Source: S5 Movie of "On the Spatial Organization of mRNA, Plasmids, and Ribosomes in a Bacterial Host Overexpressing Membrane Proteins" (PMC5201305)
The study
The authors use single-cell fluorescence imaging in the bacterium Lactococcus lactis to follow the mRNAs of overexpressed membrane proteins, along with translation and growth.

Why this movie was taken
It is one of several time-lapses of cells expressing mRNA for PS1Δ9, a human membrane protein (presenilin 1 lacking exon 9) foreign to this host. The mRNA carries 12 MS2 binding sites, which are bound by the co-expressed coat protein MS2-GFP (strain LG010), so the GFP signal reports the mRNA; unbound MS2-GFP may also contribute. Expression was induced with nisin in liquid culture, then cells were moved to an agarose pad with growth medium but no added nisin. Widefield microscopy, 100× objective. Two panels, not labelled but apparently: left, GFP fluorescence (white on black); right, phase contrast of the same field (cells dark), with clock and scale bar. The clock runs from 0 to 312 min over 40 frames, about 8 min apart if evenly spaced. Scale bar 2 µm.

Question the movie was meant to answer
After transfer to medium without inducer, where is the labelled mRNA in the cells, and do its distribution and the cells' size, shape or number change over time?

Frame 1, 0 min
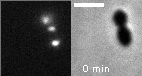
*Lactococcus lactis* is a small ovoid bacterium that grows in pairs or chains, dividing by building a septum across mid-cell. Nisin switches on its promoter through the NisK/NisR two-component system, and these cells have been induced to transcribe PS1Δ9, a human multi-spanning membrane protein. Normally, ribosomes translating such a message are directed to the membrane, where the protein is inserted as it is made; a foreign sequence may engage this route poorly, leaving the transcript unproductive and burdening the host. MS2-GFP bound to the transcript reports its position, although aggregated or free coat protein could add signal.

At the start, two cells remain joined at a deep constriction, one nearly round and about 1 µm across, the other about 1.4 µm long. The longer cell holds its label in two compact foci, one near the junction with its partner and a brighter one at its outer pole. The rounder cell holds a dimmer focus within a diffuse haze, perhaps free MS2-GFP or out-of-focus signal. Neither cell shows a continuous membrane outline, so the mRNA appears clustered, probably in the space left by the nucleoid, which is not labelled here. Without added nisin, the test is whether these clusters persist, disperse or dilute, and whether the cells grow and divide. One frame cannot show whether they are growing or arrested.

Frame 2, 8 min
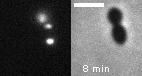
The longer cell keeps both label clusters where they were, one at each end and about 1 µm apart, even though the pair has shifted as a unit on the pad. A freely diffusing single transcript could cross a cell this small within seconds to minutes, so staying put for 8 min suggests large assemblies, probably confined outside the nucleoid or held near the poles. Persistence alone does not show that the mRNA is stable: bacterial messages often last only minutes, but bound MS2-GFP may protect them, residual nisin may sustain transcription, or the coat protein may itself be aggregated.

In the rounder cell, the label now looks broader and less peaked. Its cluster may have moved in depth or loosened, and one interval cannot separate these.

The cells remain joined, and their combined length is essentially unchanged. The slightly wider, paler outlines fit a focus shift better than growth. Eight minutes is too short to call them arrested.

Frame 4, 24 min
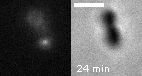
The cells still hold their label in the same three places until 16 min, so the assemblies outlast two intervals without added nisin. In the rounder cell, the broad signal tightens again into a bright focus by then, so its spread at 8 min was more likely a cluster moving in depth than one loosening. The longer cell's focus near the junction has meanwhile dimmed a little, from a change in depth or some loss of bound MS2-GFP.

At 24 min only the outer-pole cluster stands out above a faint haze, but the cell outlines blur at the same moment. Lost focus therefore explains most of the dimming, and this is not evidence that the mRNA has decayed or dispersed.

The pair remains joined at the same constriction and, to 16 min, no longer than before. Healthy *L. lactis* in rich medium can double in under an hour, so growth is probably slow or lagging, perhaps from the expression burden or the transfer to the pad.

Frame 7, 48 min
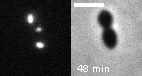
The label clusters were never lost: as the cells return to sharp focus at 32 min, all three reappear in their former places, so the 24 min dimming was optical. The longer cell still holds its two foci about 1 µm apart. Long-lived assemblies, whether transcript bound by MS2-GFP or aggregated coat protein, fit better than rapid turnover.

The rounder cell's focus, once the hazier one, sharpens until it rivals the outer-pole cluster, and between 32 and 40 min it moves about 0.15 µm farther from the junction along its side wall. The summed signal in that cell does not rise as the focus tightens, so the cell is not visibly adding labelled mRNA or MS2-GFP; its cluster has either compacted or come into the focal plane. By 48 min it is stretched along its cell while the outer-pole focus is stretched across its own, perhaps unresolved neighbouring particles or assemblies shaped by the space around the nucleoid. The junction focus brightens, then dims, without a trend.

The pair lengthens only slightly, to about 2.6 µm, and stays joined with no new constriction. Growth is slow at best.

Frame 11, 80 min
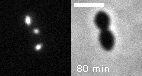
The pair grows, but far more slowly than healthy cells: 80 min after leaving nisin it is about 2.7 µm long and its projected area is only about a tenth larger than at 16 min. It has neither separated nor started a new constriction. At a healthy doubling time each cell should have lengthened obviously by now, so a short adjustment to the pad is less convincing. Lasting stress from membrane-protein expression is plausible: in liquid culture, PS1Δ9 cut the growth rate of *L. lactis* to about a third of control (PMC3164122). Light exposure or the pad could also hold growth back, though companion PS1Δ9 cells on such a pad grow by at least half over a similar time.

Such small growth can dilute the label only slightly. All three clusters persist, the longer cell's two still about 1 µm apart. Summed over each cluster, the two brighter ones have lost roughly a sixth and a quarter of their signal since 48 min, although their saturated cores look unchanged. Bleaching or slow label loss could explain this. The junction cluster fades at 72 min and recovers by 80, so it was not lost. The outer-pole cluster repeatedly changes tilt and ends more compact, so its earlier crosswise stretch was not a fixed shape; rotation or unresolved particles shifting could explain this. The rounder cell's cluster stays elongated and off-centre, toward one side wall, consistent with exclusion by a central nucleoid or with membrane attachment.

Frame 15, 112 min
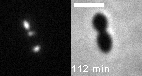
The clusters in both cells prove mobile over short distances but do not disperse, so they behave like loosely confined assemblies, not particles fixed to one spot on the membrane. In the rounder cell, the cluster keeps to its side wall until 96 min, lies nearer the midline at 104, and by 112 sits about 0.2 µm closer to the junction. The junction cluster, still inside the longer cell, shifts across it by a similar amount between 96 and 104 min. The pair rolling on its long axis could explain the crosswise shifts but not the approach along it. Slow diffusion around the nucleoid probably contributes.

The junction cluster dims from 88 min and does not fully recover. All three end less intense than at 80 min, so bleaching, focus or modest loss of bound MS2-GFP are possible, but dilution is not: the pair stays about 2.7 µm long, joined and without a new constriction. Growth remains essentially stalled.

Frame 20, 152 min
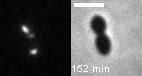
The rounder cell's label cluster relocates toward the cell junction. It backs about 0.1 µm away at 120 min, then advances in uneven steps, from roughly 0.7 µm to 0.4 µm from the constriction by 152 min, while its long axis tilts toward the junction. The advance exceeds the earlier jitter, so the cluster probably escaped its old position by slow, hindered diffusion and found another pocket beside the nucleoid; directed transport is not excluded. It does not visibly cross the constriction. In *E. coli*, protein aggregates move passively and collect in nucleoid-free space (PMC3636022).

The longer cell's junction cluster is by 120 min a faint smear across the cell and stays that way through 152. The other two look bright and compact beside it, but they have been losing label too, masked by their saturated cores: the junction cluster still averages a little under a fifth of the pair's clustered signal, as at the start. A shared cause such as bleaching therefore fits better than selective decay of one assembly, while defocus or spreading could make the junction cluster look broad. The outer-pole cluster keeps its distance of about 1 µm from it, shifting only slightly across its pole.

The pair is about 2.7 µm long, joined and without a new constriction. More than two and a half hours without added nisin have not restored clear growth.

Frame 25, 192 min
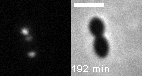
The rounder cell's cluster settles in its new place: from 152 to 192 min it stays about 0.4 µm from the constriction, so its advance toward the junction has stopped and the new position is stable for at least 40 min. It becomes rounder and less peaked at 192 min, but its summed signal does not drop at that step, so this is more likely a change in shape, orientation or depth than sudden loss of labelled mRNA.

The longer cell's junction assembly remains a faint, broad patch, and its outer-pole cluster also weakens while holding its place. Over the interval all three lose label gradually, without a marked change in their shares. Bleaching or slow loss of MS2-GFP common to all would explain this better than breakdown of any one transcript cluster. No label spreads visibly through the cytoplasm.

Both cells stay phase-dark, so they have not visibly lysed. The pair is about 2.7 to 2.8 µm long and joined, with no new constriction: growth remains stalled after more than three hours.

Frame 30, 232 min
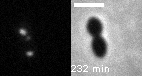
The longer cell's junction assembly keeps a compact core, so it has not simply dissolved into the smear seen before. Its faint patch tightens into a small spot at 208 min, broadens again by 224, and is a dim but distinct point at 232. A particle moving in depth could do this. It never regains its early intensity, however, so some loss of transcript, MS2-GFP or fluorescence remains likely.

The rounder cell's cluster is slightly more peaked at 208 min, so its lower peak at 192 did not begin a rapid breakdown. It stretches obliquely across the cell at 224 and ends somewhat dimmer, perhaps as unresolved particles separate or the assembly turns, but keeps its place near the constriction. The outer-pole cluster stays about 1 µm from the junction cluster and only changes tilt.

The pair remains about 2.7 to 2.8 µm long, joined and without a new constriction, with no measurable gain since 192 min. Nearly four hours after transfer, growth has effectively stopped, so nothing is diluting or sharing out the label; slow bleaching or label loss fits the gradual dimming better.

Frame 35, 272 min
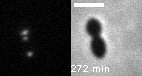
The longer cell's junction cluster regains part of its signal, so its earlier dimming was not wholly transcript decay or bleaching. It is a faint smear at 240 min, but distinct at 256 and compact again at 272, though still weaker than at the start. Movement into focus is the simplest explanation; recruitment of more labelled mRNA or MS2-GFP would also fit, without showing new transcription.

In the rounder cell, the cluster moves from the side wall toward the midline at 256 min, partly returns at 264, then comes back by 272 with its tilt reversed. This looks like confined wandering or turning around the nucleoid, although cell rolling could contribute. The two clusters flanking the constriction end about 0.4 µm apart but remain separate, with no visible transfer between cells. The outer-pole cluster becomes rounder and dimmer without leaving its pole.

The pair remains about 2.8 µm long, joined and without a new constriction, so growth is still stalled after four and a half hours.

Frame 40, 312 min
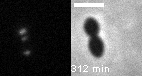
The pair ends the movie much as it began, intact-looking but not proliferating. After 312 min without added nisin, both cells remain phase-dark and joined, about 2.7 to 2.8 µm long, with no new constriction. The pair has gained only about 0.2 µm in all, none of it clearly since 272 min. Stress from PS1Δ9 expression is a plausible cause. Companion PS1Δ9 cells on similar pads elongate, and some divide, so these conditions do not always block growth; still, one pair cannot exclude effects of light or local pad conditions.

All three label clusters survive in place. The junction cluster loses the compactness it had at 272 min and ends faint and broad, but its summed signal hardly falls, so a particle moving in depth or spreading fits better than steady recruitment or decay. The outer-pole cluster stretches across its pole from 296 min and dims, still about 1 µm from the junction cluster. The rounder cell's cluster remains tilted near the constriction; a pinpoint on its edge keeps a fixed place in the image and is probably detector noise.

The label therefore stays clustered, weakening without dispersing or being appreciably diluted. Stabilised transcript or persistent MS2-GFP aggregates could both explain this.

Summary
Nisin-induced *Lactococcus lactis* cells transcribe PS1Δ9, whose MS2 sites bind MS2-GFP and so report the mRNA. Cells normally couple translation to membrane insertion, and this foreign message may use that route poorly.

At 0 min two joined cells hold three label clusters: two at opposite ends of the longer cell, one in the rounder cell. The longer cell keeps its pair about 1 µm apart for 312 min, probably confined by the nucleoid or by attachment. The rounder cell's cluster lies along a side wall, about 0.7 µm from the constriction at 48 min. It wavers at 112 and 120 min, advances to about 0.4 µm by 152, and stays at 0.3 to 0.4 µm to the end. All three clusters fade together, to roughly a quarter to a third of their starting signal; saturation of the two brighter ones makes the junction cluster seem to fade first. A shared cause such as bleaching is likely, with focus and label loss also possible.

The cells barely grow, from about 2.5 to 2.7 or 2.8 µm combined and about 15% in projected area, nearly all in the first two and a half to three hours. They neither separate nor start a new constriction. Expression stress is plausible but unproven: PS1Δ9 slows *L. lactis* growth about threefold in liquid culture (PMC3164122).

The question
The movie answers this partly. The label stays in three clusters, near the longer cell's two ends and, in the rounder cell, first by a side wall and later near the constriction (0, 48, 152, 232 and 312 min). No cluster visibly divides, merges or spreads into the cytoplasm. Cell number stays at two. Shape is nearly unchanged, and the size increase is small, though larger than frame-to-frame measurement noise.

The positions of the label are clear, but its identity is not: without a control expressing MS2-GFP alone, or an independent mRNA probe, intact transcript cannot be told from coat-protein aggregates. In companion PS1Δ9 movies, cells on similar pads whose clusters disperse do elongate, and some divide. That makes the pad alone a weaker explanation here, but one pair, with no uninduced comparison, cannot show that induction or the clusters caused the arrest.

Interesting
1. The rounder cell's cluster moves toward the constriction, mostly between 120 and 152 min, and closes from roughly 0.9 µm from its neighbour's junction cluster at 48 min to 0.5 µm at 312. It may be settling into nucleoid-free space at the new pole, as passively diffusing protein aggregates do at poles in *E. coli* (PMC3636022). I am fairly sure of the net shift, unsure of the cause. Imaging a DNA stain and a membrane stain in three dimensions would test this.

2. The pair stays deeply constricted for over five hours without separating, and the constriction does not deepen. Septation may have stalled, or it may have finished without the linking wall being cleaved. The lack of separation is clear; which step failed is unknown. A membrane or cell-wall dye, and bleaching a cytoplasmic marker in one cell, would show whether the cytoplasms connect.

3. The three clusters, in two cells, fade at similar rates, halving about every 140 to 170 min. Average *L. lactis* messages halve in about 6 to 17 min (PMC3596320), so either this message is unusually stable, it is still being made, or the label outlives it as coat protein. The shared fading is fairly clear; its cause is not. Varying the exposure frequency would separate bleaching from loss, and a direct mRNA probe at early and late times would show whether transcript remains.

